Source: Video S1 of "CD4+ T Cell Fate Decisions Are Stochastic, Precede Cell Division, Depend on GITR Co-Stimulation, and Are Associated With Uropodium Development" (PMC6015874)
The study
The authors stimulate naive CD4+ T cells from T cell receptor transgenic mice in culture, using bone marrow-derived dendritic cells plus the matching Dby peptide, and follow division, cell shape, mitochondria, signalling and differentiation, mostly by imaging flow cytometry of fixed cells.

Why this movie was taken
It adds live imaging to the fixed-cell measurements of cell shape and mitochondria. It shows CD4+ T cells being activated by dendritic cells plus Dby peptide. T cells were labelled with cell trace violet (a dye that binds cell proteins; apparently blue here) and mitochondria with Mitotracker Deep Red (apparently red), over a grey transmitted-light image; the colour assignment is inferred. Single panel, 55 frames. The caption refers to cells A and B, but these labels are not visible in the first or last frame. The printed clock runs from 00:00 to 18:00; its units are not stated. The mouse strain for this movie, culture day, frame interval and scale are not given.

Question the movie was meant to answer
How are mitochondria distributed in live T cells, and how does this relate to cell shape and movement?

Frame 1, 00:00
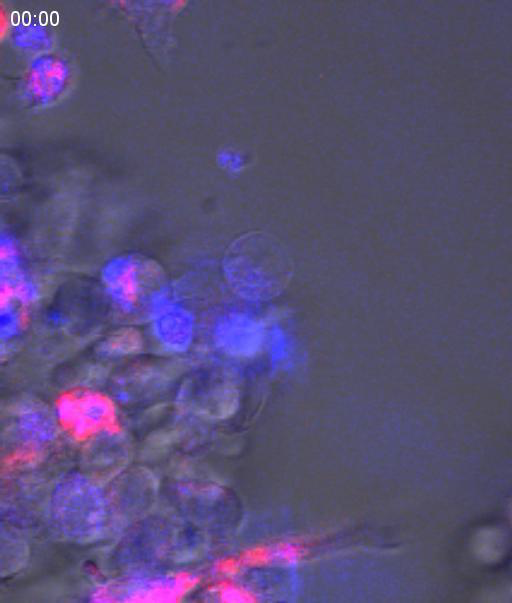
CD4+ T cells are being activated in clusters around dendritic cells, which hold Dby peptide on MHC class II for the matching T cell receptor. In other T cell work, receptor engagement polarises the cytoskeleton and raises energy demand. Mitochondria travel on microtubules and can gather at the synapse, where they buffer calcium, or at the rear of a crawling cell, where their ATP supports actomyosin contraction. The movie asks which arrangement accompanies which shape and movement.

At the start, the culture is a crowded aggregate bordering open space, consistent with antigen-driven clustering, though one frame cannot show who is signalling to whom. Cells differ widely in Mitotracker, whose uptake depends on mitochondrial mass and membrane potential: one compact cell within the aggregate is packed with signal, while several CTV-bright neighbours have almost none, perhaps because they are quiescent or dying. CTV also varies, as expected if some cells have diluted it by dividing, but unlabelled dendritic cells and focus contribute. A rounded cell near the aggregate's upper edge holds its mitochondria off-centre, whereas an elongated cell at the lower margin carries them into the base of a long process with a Mitotracker-poor tip. That cell could be a polarised T cell or a dendritic cell; its movement should help decide.

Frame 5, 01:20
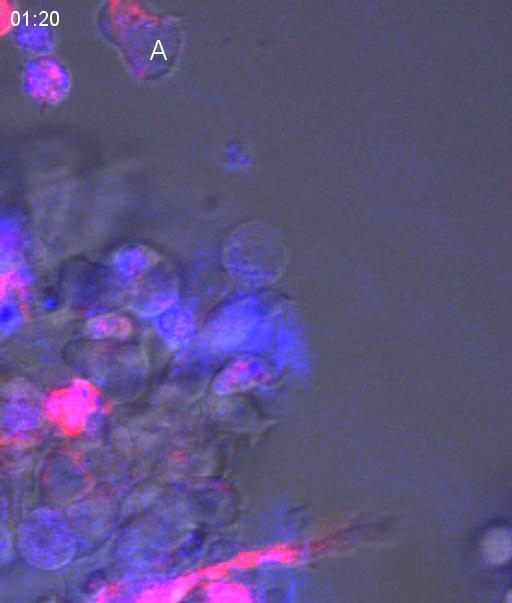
Cell A is remodelling its cortex and repolarising at the open margin. It retracts the pointed process it had at the start, rounds up by 00:20–00:40, then ruffles and pushes a broad, Mitotracker-poor lobe into the free space by 01:20. Most of its mitochondria now lie at the opposite end, with a smaller patch near the lobe's tip. Actin assembly probably drives the lobe, while microtubules and the nucleus keep most mitochondria behind. That would suit rear contraction, but A has moved too little to show which end leads.

The elongated cell at the lower margin keeps its process in place, which favours an anchored cell, perhaps a dendritic cell, over a crawling T cell. Within the aggregate, the Mitotracker-packed cell changes outline without travelling far, and a cell below it shows mitochondria in a peripheral rim, probably around a large nucleus. The off-centre cluster noted earlier at the upper edge has faded, probably by turning out of focus.

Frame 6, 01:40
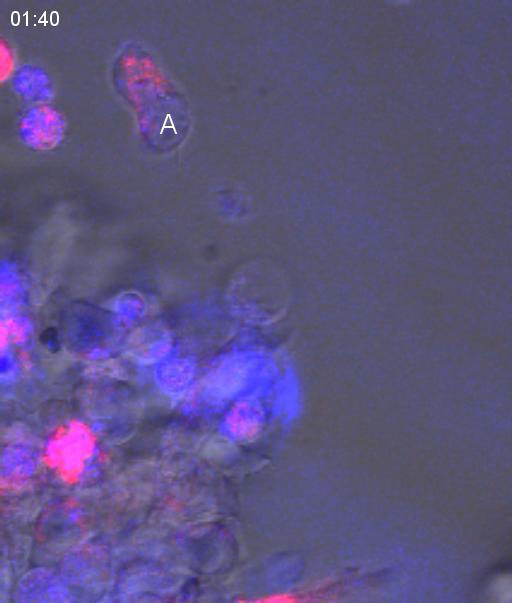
Cell A now extends in a clear direction: its Mitotracker-poor lobe is the leading end. The whole field shifted between these frames, so much of A's apparent travel is not its own, but against its neighbours its lobe still advances by a fraction of a cell length. A becomes an elongated cell with a slight waist, its mitochondria packed in the trailing half and strung along one side through the waist to the base of the lobe. This supports the earlier idea of actin-driven protrusion with mitochondria behind, where their ATP could serve actomyosin contraction. The waist may be such a contraction, or a nucleus squeezing forward. The rear was cut off before, so its retraction cannot be judged.

In the aggregate, the Mitotracker-speckled cell beside the large CTV-bright area changes from a wedge to a round profile without travelling, its mitochondria still dispersed. It may have relaxed from a contact or turned in the focal plane. The Mitotracker-packed cell and the elongated marginal cell hold their places.

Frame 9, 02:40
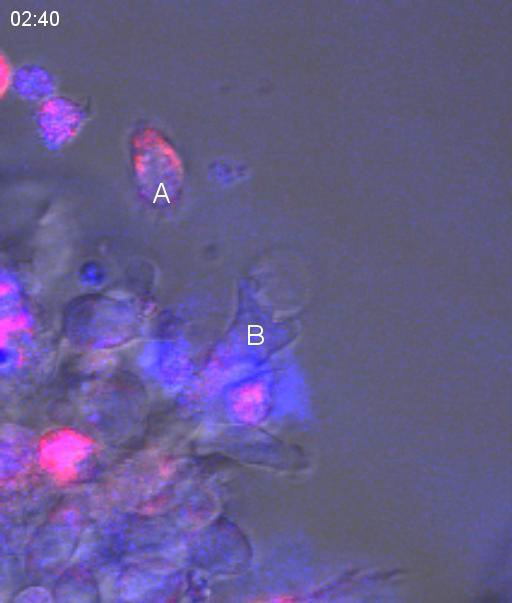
Cell A is now crawling toward the aggregate, lobe first, and its rear keeps up. Its neighbours barely move, so the advance, over half a cell length, is its own. The front leads throughout; the rear narrows by 02:20, then pulls in fastest by 02:40, leaving a shorter oval without the waist. That fits actomyosin contraction pushing the cell body forward after actin-driven protrusion. Mitochondria stay behind the front, ending as a cap over the rear and along both flanks, probably around the nucleus. Rear retraction, not visible earlier, supports ATP supply there, but position alone cannot show it drives contraction.

Cell B, at the aggregate's edge, extends pointed processes beside a pale round cell. They carry little Mitotracker, again suggesting that protrusions form without bulk mitochondria. A neighbour below also extends into open space. Its CTV is barely above background, which could mean a dendritic cell, but also a T cell lying mostly out of the focal plane. The speckled round cell near A becomes angular with mitochondria still dispersed, so shape change does not always bring mitochondrial polarity.

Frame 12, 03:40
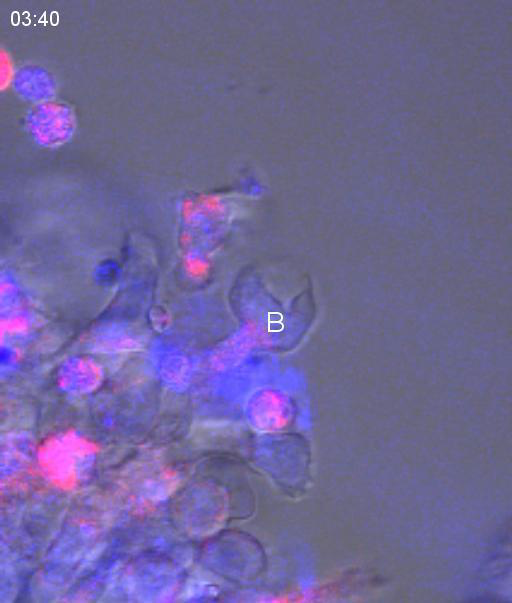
Cell A keeps crawling toward the aggregate, advancing nearly a cell length past almost stationary neighbours, but its mitochondria are now split between both ends. A second cluster appears near the front by 03:00, linked to the rear cap along one flank, and by 03:40 it is packed into a narrow knob ahead of a waist, with only a thin Mitotracker-poor rim in front. This corrects the earlier impression that the bulk stays behind: a large share now sits near the front while A advances. Microtubule transport or cytoplasmic flow past the nucleus could do this. A's rear stays broad, and a thin strand reaches a small CTV-labelled body, perhaps an adhesion slowing retraction.

Cell B spreads its points into a two-pronged cup around the pale round cell, while its mitochondria line a narrow stalk leading back into the aggregate. Contact-guided actin protrusion probably shapes the cup; whether this is migration or engulfment is unclear. A neighbouring cell's tall process is likewise Mitotracker-poor, whereas the speckled cell rounds up with mitochondria still dispersed.

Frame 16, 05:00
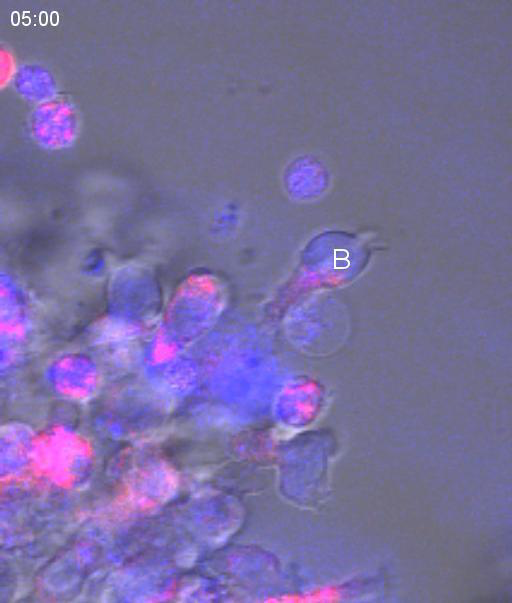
Cell B is committing to one front and crawling out of the aggregate. Its cup becomes lopsided by 04:00, one prong is lost by 04:20, and the other becomes an elongated leading end with a fine tip. By 05:00 B has a rounded head and a narrow tail that has also moved outward, so this is real migration. Engulfment is now unlikely: no body is seen inside B, and a pale round cell, perhaps the same one, lies outside it beside the tail by 04:40. The cup was probably two competing protrusions. Mitochondria stay out of the head and line the neck and tail, consistent with energy supply to a contractile rear, though the tail may simply be where they fit.

Cell A shows a different arrangement. Its rear separates from the small CTV-labelled body by 04:00, and A advances about another cell length into the aggregate. The mitochondria-packed knob leads and ends against a CTV-labelled cell, while a second cluster caps the rear around a probable nucleus. The leading cluster might serve a forming contact, but it preceded this one. Nearby, the cell with the tall process retracts and rounds up.

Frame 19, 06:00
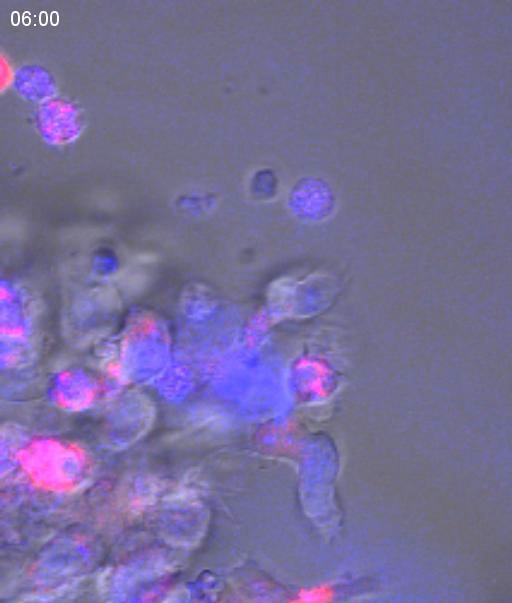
Cell B reverses: its head draws back toward the aggregate by about half a cell length, and the Mitotracker-rich tail moves inward about three quarters as far. B therefore travels tail first rather than only shortening onto a fixed rear, so having one front did not commit it to leaving. By 06:00 the head is smaller and pinched, yet its mitochondria still fill the neck and tail, which now face the direction of travel. Mitochondrial position did not flip with direction here; probably an attachment deeper in the aggregate, out of view, pulls the tail and the head follows. The pale round cell beside it loses its sharp outline by 05:20 but leaves a speckled, weakly CTV-labelled disc, which favours loss of focus over rupture.

Cell A turns and pushes deeper, past a nearly stationary CTV-labelled cell, so that cell was not a lasting stop. Its leading mitochondrial knob broadens, then shrinks to a small spot, probably by redistribution or tilting out of focus, while the rear cap persists.

Below, the neighbour that looked CTV-poor at 02:40 is now clearly CTV-labelled, so it is more probably a T cell coming into focus than a dendritic cell. It stretches a narrow Mitotracker-poor process into open space; its mitochondria, apparently in the same cell, stay at the base. This resembles B's earlier outward extension.

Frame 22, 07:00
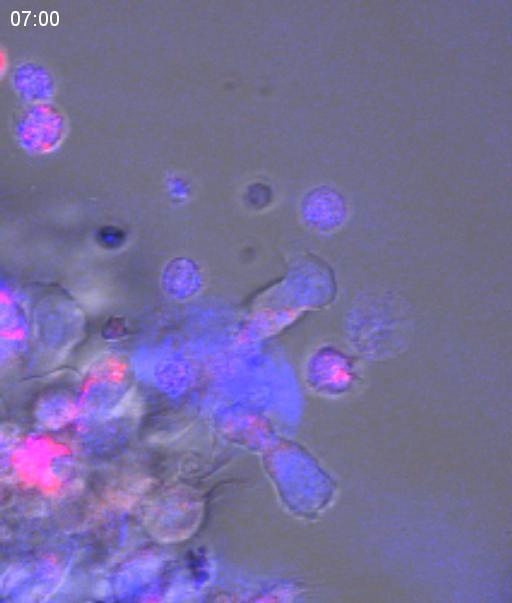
Cell B and the cell below it now share one architecture, a broad Mitotracker-poor head with mitochondria packed into a narrow neck and rear. B is no longer withdrawing: its head turns and widens, and mitochondria stretch outward through the neck to the head's base. The lower cell's thin process shortens, and its ragged tip becomes smooth and round by 07:00, while CTV signal fills it ahead of a waist. The nucleus and cytoplasm have probably squeezed forward, leaving mitochondria behind, though no nuclear label confirms this.

Cell A crawls deeper by over half a cell length, its rear cap now joined to the front by mitochondria along one flank, consistent with movement along microtubules.

The compact Mitotracker-rich cell at the margin separates from the aggregate, and its mitochondria gather on the outward side while it stays roughly round, so mitochondrial polarity does not require elongation. Beside it, a pale, swollen body with weak CTV sharpens by 06:40, then loses part of its outline by 07:00. Its CTV falls only slightly, so it has probably tilted or left focus rather than burst.

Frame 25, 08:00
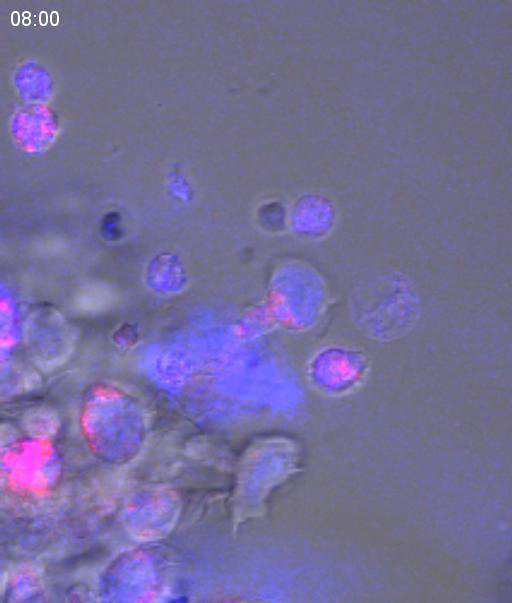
Cell A has stopped elongating and is rounding up inside the aggregate. Its rear pulls in by 07:40 while the opposite end barely advances, leaving a smooth oval without a waist. Its mitochondria stay polarised as a crescent over the old rear and one flank, probably pressed there by a large nucleus, so this asymmetry outlasts crawling.

Cell B stalls with its head drawn slightly back. Its tail end hardly moves, but the neck thins and mitochondria collect in a V around the head's base. They have probably been carried forward along microtubules or squeezed out of the contracting neck, which would be a step toward releasing the tail.

The lower cell loses its smooth front: its head shortens, sprouts spikes and draws back toward the aggregate. Its Mitotracker and CTV signals fall together, so it has probably tilted out of focus rather than lost mitochondrial potential.

The free Mitotracker-rich cell becomes more pointed on the side holding its mitochondria. The swollen body beside it shows only part of its outline, but its CTV holds steady, so its earlier fading was a change of focus or tilt, not rupture.

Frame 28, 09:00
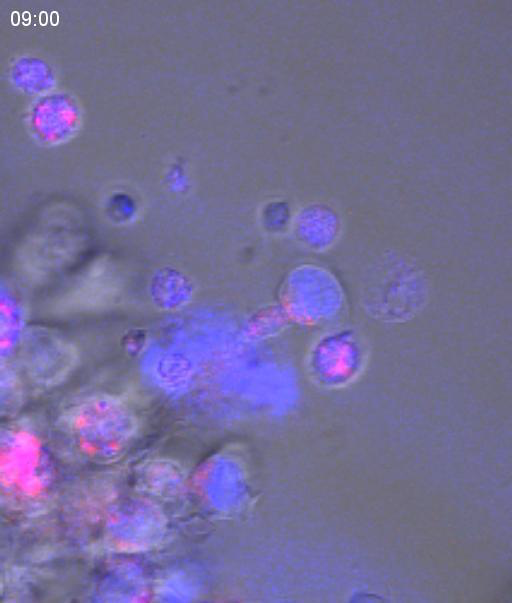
Cell A has stopped crawling and lost its polarity. It becomes smaller and rounder, and by 08:20 Mitotracker appears on the side opposite the crescent; by 09:00 separate clumps ring the cell. Its mitochondria have probably redistributed as its cytoskeletal axis relaxed, although rolling could also show the old cap face-on. The asymmetry noted at 08:00 therefore outlasted crawling only briefly, at least in this view.

The lower cell retracts toward the aggregate and compacts by 08:40, probably by cortical contraction. Its mitochondria reappear on the aggregate-facing side of a CTV-filled body, supporting defocus as the cause of their earlier loss. As in B's withdrawal, they face the direction of travel. By 09:00 its outer edge is ruffling again.

Cell B's head becomes smoother and rounder, with mitochondria cupped at its base and through the neck. The tail edges outward but is not released.

The free Mitotracker-rich cell shortens, then forms a point away from its main mitochondrial cluster, so its earlier match between point and mitochondria was transient.

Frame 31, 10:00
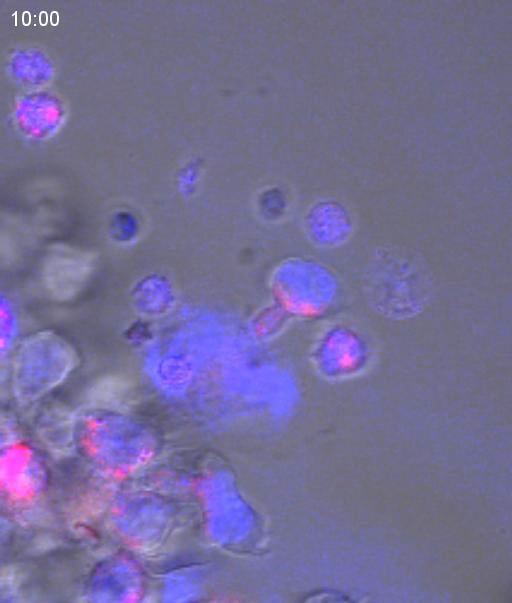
Cell A is repolarising after its brief rounding. The clumps that ringed it at 09:00 give way to a crescent along one flank by 09:20–09:40, and by 10:00 the cell is a larger oval with mitochondria along that flank and at both ends. The loss of polarity noted at 09:00 was therefore short-lived, or partly a change of view. Mitochondrial asymmetry reappears before A visibly elongates, so it does not simply follow from a stretched shape.

The lower cell reverses its retraction: it lengthens steadily from 09:20 and by 10:00 pushes a broad, CTV-filled front with a thin, ruffled rim into open space. Its mitochondria stay on the aggregate-facing side, now its rear. As in B, direction changes without the mitochondria changing ends, probably because a new actin-driven front forms while the rear remains anchored.

Cell B's head broadens sideways while mitochondria concentrate in a band at its base. Its tail edges slightly outward and stands clear of the large CTV-bright area, suggesting that contraction is drawing the rear in, though B makes little forward progress.

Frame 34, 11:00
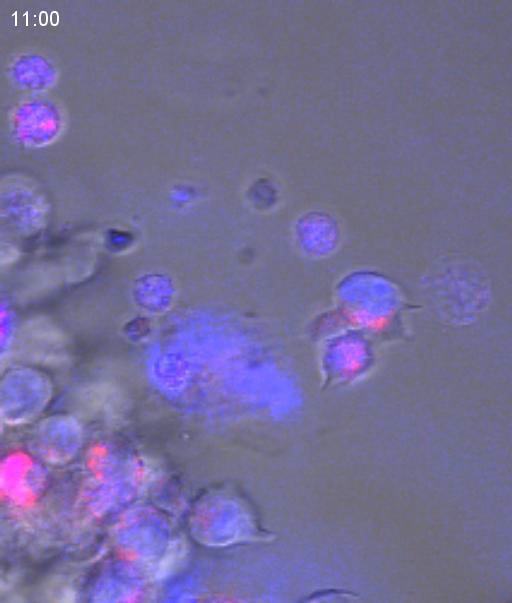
Cell B ends its stall and crawls outward by about one head diameter, mostly after 10:20, while most neighbours barely move. Its tail keeps pace, so the rear is released from whatever held it. Thin spikes form on the head by 10:20, and by 11:00 sharp spikes and a pale, Mitotracker-poor fringe mark its outer side, probably new actin protrusions. Mitochondria stay banded at the head's base while the tail becomes dimmer, so the bulk lies behind a probable nucleus rather than at the extreme rear. The swollen body ahead moves outward in step, and a fine process reaches it by 10:40; the head itself stays clear of it, so B may be displacing it through this process, or both may be carried by the medium. B also comes against the free Mitotracker-rich cell, which grows its own spikes, though its mitochondria stay clustered.

The lower cell loses its broad front by 10:20, rounds up and ends with one pointed process. Its mitochondria-lined neck becomes indistinct as CTV weakens, suggesting tilt or defocus.

Cell A swings its long axis and pushes nearly half a cell length deeper into the aggregate. Mitochondria first line one flank, then by 11:00 gather mainly at the trailing, outer end, with smaller patches along the edges. Having led with a mitochondrial knob on entry, A now advances with the bulk behind.

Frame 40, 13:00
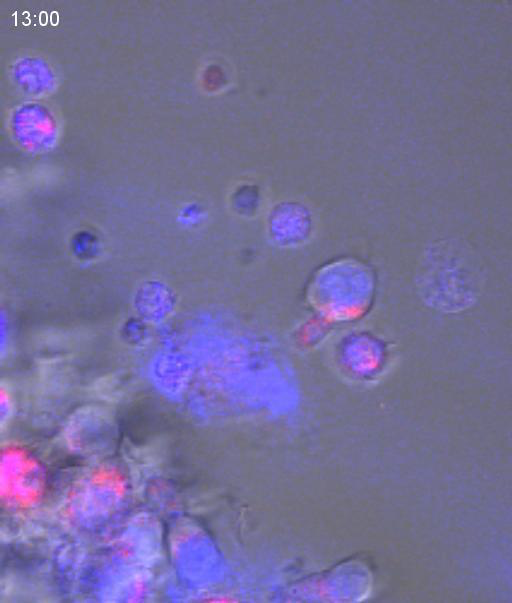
Cell B stops advancing and settles into a hand-mirror shape. In other T cell work this shape has a round body holding the nucleus, a narrowing zone with the microtubule-organising centre, and a uropod behind [PMC2276041]. Its head rounds, loses its spikes by 12:00, bulges briefly at 12:20–12:40 and rounds again. Head and tail shift back by under half a head diameter, but nearby free round bodies drift the same way, so part of this is passive. Mitochondria stay banded at the head's base and in the narrow tail, so this polarity persists without net advance; the band lies where a microtubule-organising centre would be expected. B and the free Mitotracker-rich cell part, and that cell loses its longest points. The swollen body shifts back with B, so its motion does not show whether B pushed it.

The lower cell retracts its process, is round by 12:00, then elongates and moves along the aggregate's margin by over half a cell length. Its mitochondria sit at the trailing end. Another cell farther down extends a Mitotracker-poor lobe by 13:00, with mitochondria behind.

Cell A, followed through the crowd, has stopped beside the Mitotracker-packed cell. Its mitochondria compact by 11:40–12:00 into a cap at its outer end, with a smaller patch opposite, and the cap persists to 13:00 while A barely travels. Mitochondrial polarity is therefore kept in a stationary, rounded cell, perhaps through the microtubule-organising centre or a contact not resolved here.

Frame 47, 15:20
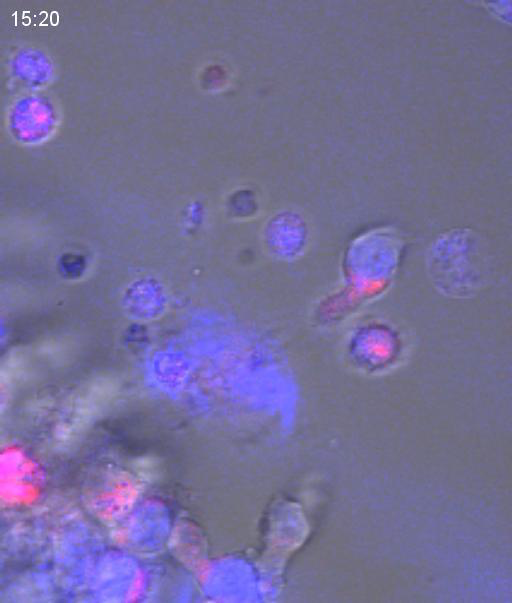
Cell B leaves its stall and crawls farther from the aggregate by over half a head diameter, well beyond its neighbours' drift. Its pale outer rim ruffles and sharpens from 13:20 while the head stays put. The cell then advances between 14:00 and 14:40 and again by 15:20, with the tail following. Actin protrusion therefore probably precedes net movement, with rear contraction catching up. Mitochondria stay at the head's base and through the neck, so the same arrangement serves both pausing and crawling; mitochondrial position alone does not set speed.

The lower cell moves along the margin until about 14:00, then stalls, its mitochondria at the trailing neck. The cell farther down swings its ragged lobe away from the margin into open space and keeps a narrow stalk, but by the end its faint, diffuse Mitotracker shows no clear rear cluster.

Within the aggregate, cell A keeps its outer mitochondrial cap while stationary until 14:40. The cap opens into a crescent at 15:00 and looks speckled by 15:20, through dispersal or a focus change.

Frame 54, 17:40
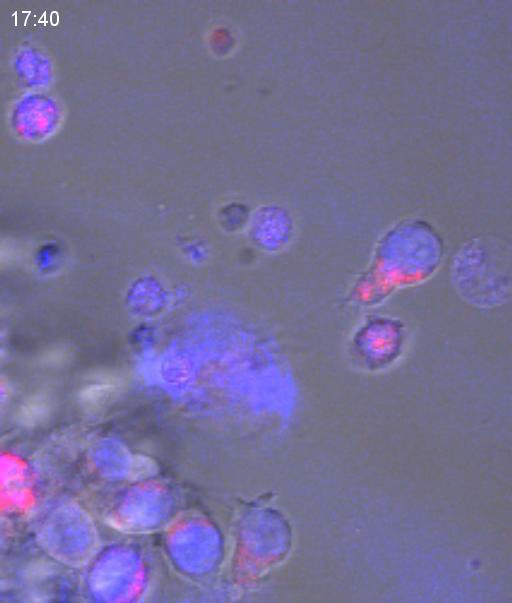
Cell B keeps crawling outward, by about two-thirds of a head diameter, with front and rear out of step. Its head stretches forward mostly by 15:40, then the tail draws in gradually until 17:40, ending with fine spikes that may be retraction fibres. This supports actin protrusion first, followed by rear contraction. Mitochondria still occupy the head's base and tail, where distinct clumps now show.

The lower cell reverses toward the aggregate. Its CTV-filled body moves into its mitochondria-rich neck from 16:40, making an oval capped by mitochondria at the now-leading end. As in B's earlier withdrawal, direction changes without mitochondria changing ends, probably because an anchored neck pulls the body in.

The cell farther down shortens and broadens, with ruffles outward and mitochondria clear at its base by 17:40, so their earlier absence was probably defocus. Within the aggregate, a CTV-labelled cell comes into view by 16:40 and a pale, Mitotracker-poor lobe bulges beside it by 17:40, probably its own bleb or protrusion. The free Mitotracker-rich cell sprouts points without travelling.

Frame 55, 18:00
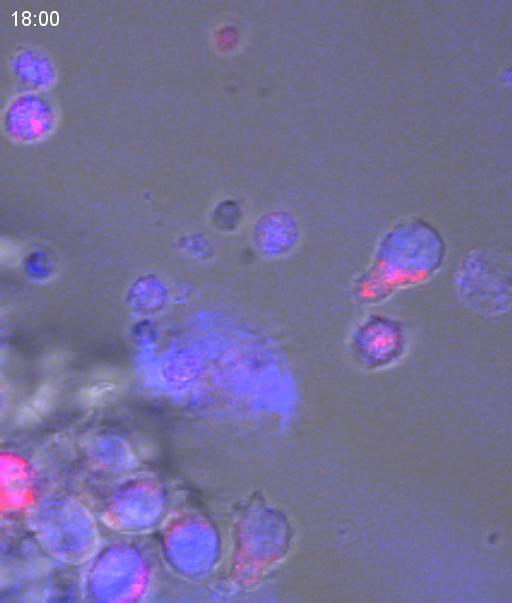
Cell B pauses with its polarity intact: the head holds its place while the tail tip draws in slightly and its fine spikes become less distinct. Mitochondria remain banded at the head's base and through the neck, again showing that this arrangement does not require forward movement.

Within the aggregate, the pale, Mitotracker-poor lobe disappears in one interval, leaving a pale shoulder on the adjoining CTV-labelled cell. This favours a short-lived bleb or protrusion pulled back by cortical actomyosin, though defocus is possible. The cell farther down gathers its outward ruffles into a blunt, ragged point and becomes angular, with mitochondria at its base and along one flank. The lower cell keeps its mitochondrial cap.

Across the movie, B's protrusive head stays Mitotracker-poor while mitochondria concentrate behind it, but A's leading cluster and the reversals without repositioning show that mitochondrial position alone predicts neither direction nor speed. Whether mitochondria drive contraction remains untested here.

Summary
CD4+ T cells in contact with peptide-bearing dendritic cells alternate between rounded and polarised crawling states. Actin-driven protrusion probably pushes the front forward and actomyosin contraction draws in the rear, while mitochondria, moved by microtubules or confined by the nucleus, take up the remaining space. Neither cytoskeleton nor nucleus was labelled. In clock units, cell A rounded up and protruded by 01:20, crawled toward the aggregate from 01:40 and entered it by about 05:00. It carried mitochondria at both ends from about 03:00, rounded up at 08:00–09:00, repolarised by 10:00, pushed deeper by about half a cell length at 10:20–11:00, then stopped with a mitochondrial cap at its outer end until 14:40. Cell B shaped a two-pronged cup by 03:40, resolved it into one head by 05:00, drew back tail first by 06:00, then stalled. It crawled out at 10:20–11:00, paused, and advanced again from about 14:00 to 17:40, ending as a hand-mirror shape with mitochondria at the head's base and in the tail. Smaller round CTV-labelled cells stayed unpolarised and travelled little. Activation itself was not reported by any label here.

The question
The movie answers this partly. In elongated or hand-mirror cells, mitochondria usually lie behind a Mitotracker-poor protrusion, in the neck, tail or flanks (A at 01:40–02:40; B at 08:00, 11:00 and 18:00). This fits other work in which mitochondria of polarised CD4+ T cells co-localise with a uropod marker [PMC9820519]. Round cells vary: some have dispersed mitochondria (upper cell, 03:40), others a cluster or cap (free cell, 08:00; A, 08:00 and 12:00–14:40). Distribution therefore follows protrusive shape better than movement, but a cap does not need an elongated cell. B keeps the same arrangement while advancing (10:20–11:00), pausing (11:00–13:00) and withdrawing (05:00–06:00). A advances with a large cluster near its front (03:40) and later with the bulk behind (11:00). Few cells, one focal plane and no perturbation mean that a causal role for mitochondria in shape or motility is not tested.

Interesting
1. Cells reverse direction without moving mitochondria to the other end (B, 05:00–06:00; lower cell, 09:00–10:00 and 16:40–17:40). In the lower cell the body moves into a mitochondria-rich neck, as if pulled onto an anchor; in B the mitochondria-rich tail itself moves inward, about three quarters as far as the head, so its rear is not a fixed anchor. Confidence is moderate. Label microtubule-organising centre, nucleus and adhesion sites in live cells, then inhibit myosin II.

2. A's mitochondria form a leading knob as it enters the aggregate (03:00–05:00), before visible contact with the CTV-labelled cell. This could prepare for a synapse, or be flow past the nucleus. Later the bulk lies at A's outer, trailing end and stays there after A stops. Confidence is moderate for both arrangements and for A's identity in the crowd, low for their purpose. Combine Mitotracker with a calcium reporter and labelled dendritic cells, with and without Dby peptide.

3. A broad CTV-bright, mostly Mitotracker-poor area stays put while T cells leave it (08:00–18:00); from 10:40 its centre hardly moves and its area falls by less than a tenth. It could be a flattened dendritic cell that took up T cell material, dying cells, or out-of-focus fluorescence. Confidence in its identity is low. Use CD11c and viability labels with z-stacks.

